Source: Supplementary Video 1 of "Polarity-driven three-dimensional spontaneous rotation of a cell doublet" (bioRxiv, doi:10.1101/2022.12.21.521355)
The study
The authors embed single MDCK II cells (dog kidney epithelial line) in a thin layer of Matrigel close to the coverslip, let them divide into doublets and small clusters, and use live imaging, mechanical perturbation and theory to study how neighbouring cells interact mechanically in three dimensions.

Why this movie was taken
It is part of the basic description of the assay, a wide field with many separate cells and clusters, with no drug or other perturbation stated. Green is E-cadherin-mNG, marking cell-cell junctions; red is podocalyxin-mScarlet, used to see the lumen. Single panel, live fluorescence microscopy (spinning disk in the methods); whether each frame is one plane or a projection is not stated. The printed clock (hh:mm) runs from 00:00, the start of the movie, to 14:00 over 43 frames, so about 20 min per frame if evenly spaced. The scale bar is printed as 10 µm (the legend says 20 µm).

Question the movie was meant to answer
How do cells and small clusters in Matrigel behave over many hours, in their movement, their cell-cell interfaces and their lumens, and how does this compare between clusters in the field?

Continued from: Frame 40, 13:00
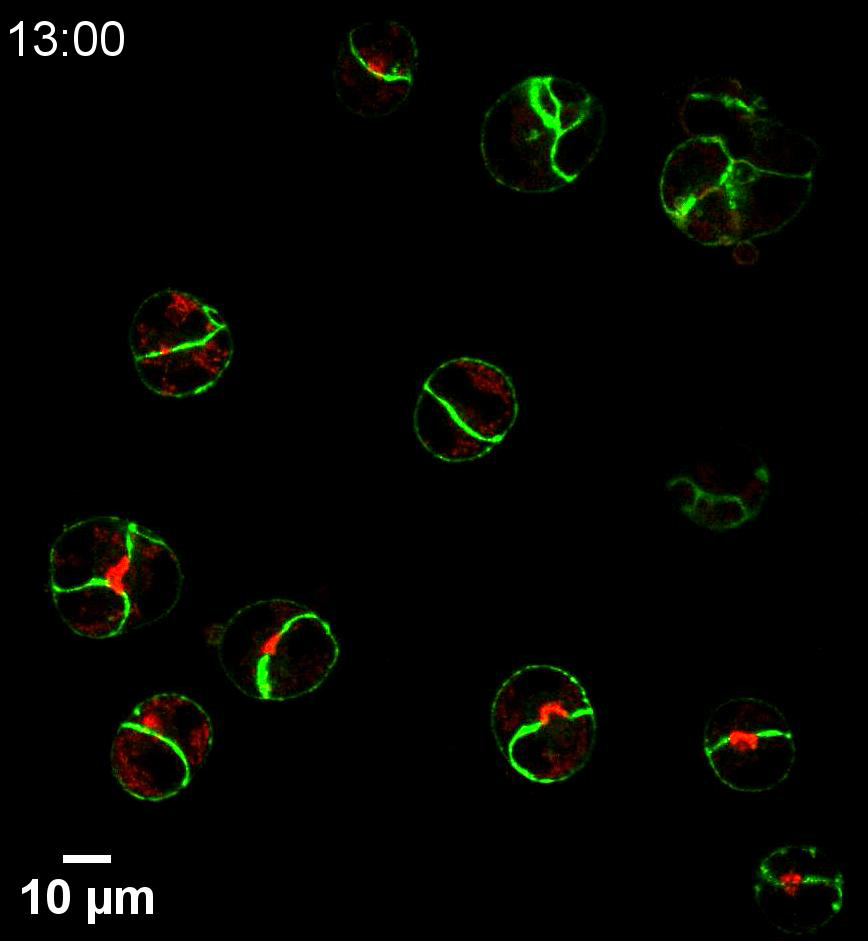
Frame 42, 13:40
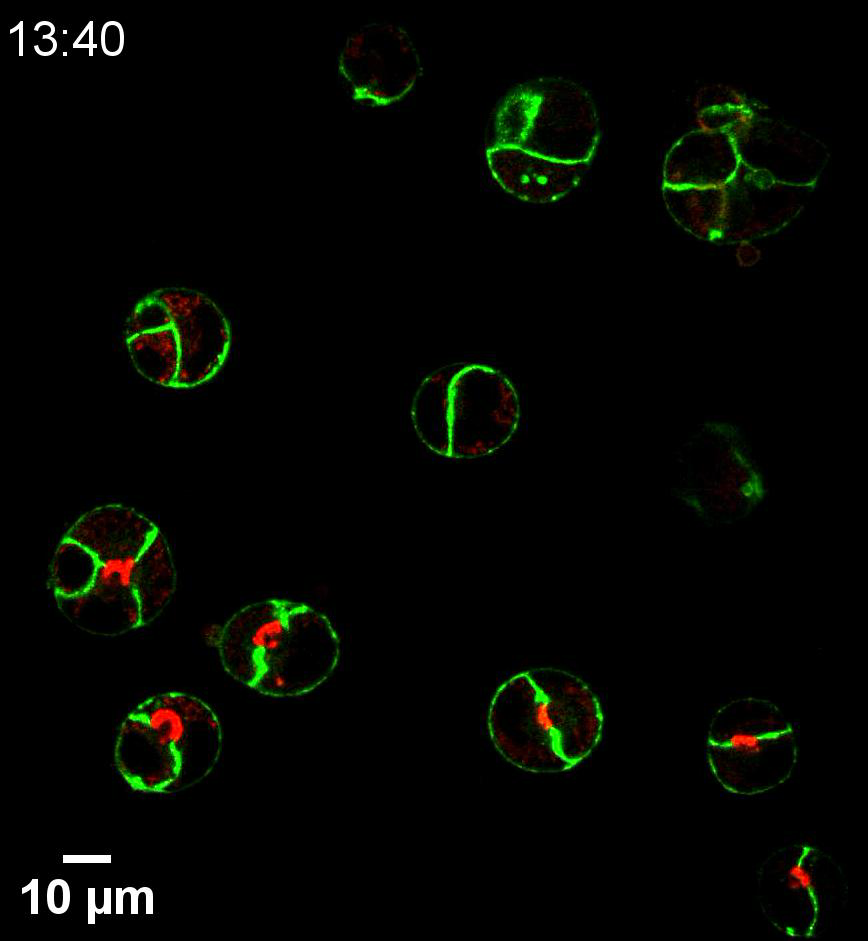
The newest pair now rotates as steadily as older ones. Its contact turned about 60° clockwise, carrying podocalyxin from one side to near the top, and its patchy E-cadherin became a more continuous line as the apical site persisted.

The lower-middle doublet turned about 90° counterclockwise while its hook unfolded into an S, but the central doublet resumed clockwise turning by roughly 50–60° as its contact curled over the larger partner. Interface bending therefore still comes and goes during rotation. The top pair rolled, its contact going from one edge to the opposite one. The left cluster (clockwise) and upper cluster (counterclockwise) each turned about 50°.

Podocalyxin opened into a horseshoe in the lower-left doublet and a curl around a dark gap in the cluster beside it. Tilt probably explains the first; the second could be an opening lumen, since that contact barely turned. Bright E-cadherin spots inside an upper-cluster cell, visible in most sections since about 11:20, are now two and travel with the rotation; they are possibly endosomes. The lower-right doublet barely moved.

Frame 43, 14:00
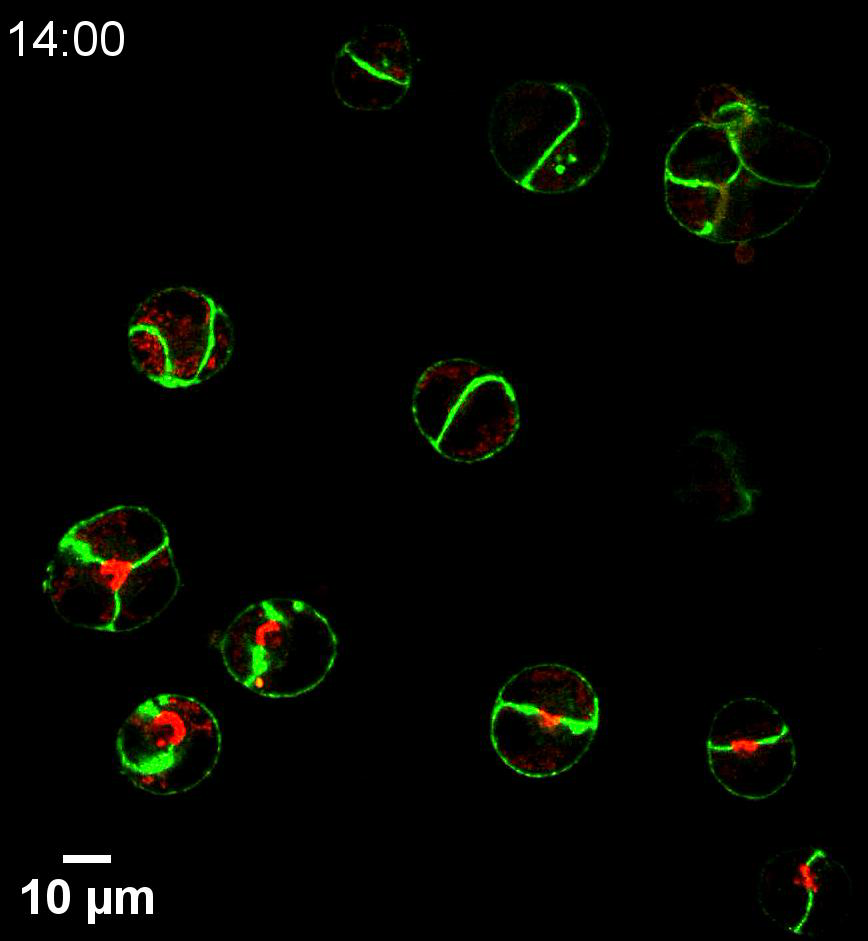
The movie ends with most groups still turning in their own sense. The lower-middle doublet swung about 50° counterclockwise while its S unfolded into a nearly straight contact, podocalyxin staying at mid-contact. The central doublet instead turned about 30° clockwise and carried its hook with it, so a bent interface can either travel with the cells or relax. Active forces probably set these shapes, although section angle contributes.

Apical sites differ between pairs. The central and top contacts are both edge-on now, yet neither carries a podocalyxin patch, as in most of their sections over the last three hours or more; the site is either held outside the section by the rotation axis or has been lost. The newest pair turned about 20° clockwise, its podocalyxin spread further along the contact.

The upper cluster turned roughly 60° counterclockwise. Its internal E-cadherin spots travelled with the same cell, supporting internal compartments, probably endosomes, although their number varies with the section. The left cluster now shows three contacts meeting at its podocalyxin site, probably because tilt hid the fourth. The podocalyxin curl beside the lower-left doublet persisted, making a lumen there more plausible. The lower-right doublet barely turned, and the upper-right cluster, now smooth and rounded, also stays nearly still, so rotation is common but not continuous or universal.

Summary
MDCK cells in Matrigel bind their neighbours through E-cadherin, place a podocalyxin-rich apical site on the shared contact, and rotate as units while staying in place. Rotation probably comes from each cell's polarised actomyosin pulling on the matrix, though neither myosin nor matrix force is imaged. Doublets were turning by 02:00, in opposite senses in different pairs, which excludes drift. Turns of 50–115° in 40 minutes were common, often with out-of-plane rolling; in sustained phases the central and lower-middle doublets and the left cluster turned about 140–150° per hour. Contacts changed among straight, bowed, S-shaped and hooked forms and often relaxed again. From about 07:00 the left cluster turned more than a full turn clockwise around its podocalyxin site, so adhesion probably held neighbours together. Single cells divided near 04:00 (top) and 10:20 (lower right), and the lower-right doublet probably formed by a division near 01:20; one cell of the cluster above the left one also seems to have divided near 04:00. In all three new pairs the E-cadherin contact came first; podocalyxin reached it after 40–60 minutes in the top pair and about two hours in the others. Rotation was visible about two hours after division in the top pair, a little later in the newest pair, and after more than three hours in the lower-right doublet. The lower-left doublet probably opened a lumen by 04:40.

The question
The movie answers clearly that rotation is common but not universal: most doublets and multicellular clusters turn, each with its own axis, sense and pace, while the upper-right cluster barely rotates and the lower-right doublet turns only in episodes. It answers partly for interfaces. They bend dynamically, and the lower-middle contact is S-shaped at 07:00 but straight at 11:00 while still rotating, so curvature does not simply track turning. Tilted single sections and 20-minute steps prevent a firm link between shape and motion. Lumens are answered weakly. Podocalyxin sites rotate with the cells in most groups, but edge-on contacts in the top pair (after about 09:00) and the central doublet (after about 11:00) mostly carry no patch, so the site lies off-section or is lost. Closed cavities are convincing only in the lower-left doublet, between 04:40 and about 08:00. The forces responsible are not tested.

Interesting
First, two doublets changed their apparent sense: the central one from counterclockwise to clockwise near 04:30, and the lower-middle one from clockwise (until about 07:00) to counterclockwise (from about 08:00 to the end). The central contact passed through a face-on view at its change, and the lower-middle one stalled, bent and tilted, so an axis tipping through the image plane may explain both without any reversal of forces; repolarisation of the cells is the alternative. Fast three-dimensional imaging with labelled myosin and matrix beads would decide.

Second, all three new pairs placed podocalyxin on the contact before visibly rotating, by only about 20 minutes in the newest pair. Apical delivery and traction may recover separately after mitosis, or share a polarity cue. In other MDCK work, Rab35 at the first cleavage site captures podocalyxin vesicles, and losing it inverts polarity (PMC4822036). Blocking apical delivery (for example by Rab35 depletion) or contractility separately, over many divisions, would test whether the order matters.

Third, the poorly rotating upper-right cluster has podocalyxin on free surfaces and, from about 04:00 to 11:20, a closed E-cadherin ring inside a larger outline. It formed a dense E-cadherin knot, then from about 11:40 became smooth and rounded, still without rotating. Inverted polarity might weaken traction; the ring could be a strongly cupped contact seen down its axis, a cell inside another cell, or an overlapping neighbour. These are guesses. Other work shows that MDCK doublets need β1-integrin to clear apical proteins from the matrix-facing surface (PMC11609601), so blocking it would test the first; z-stacks with membrane and nuclear labels, the second.

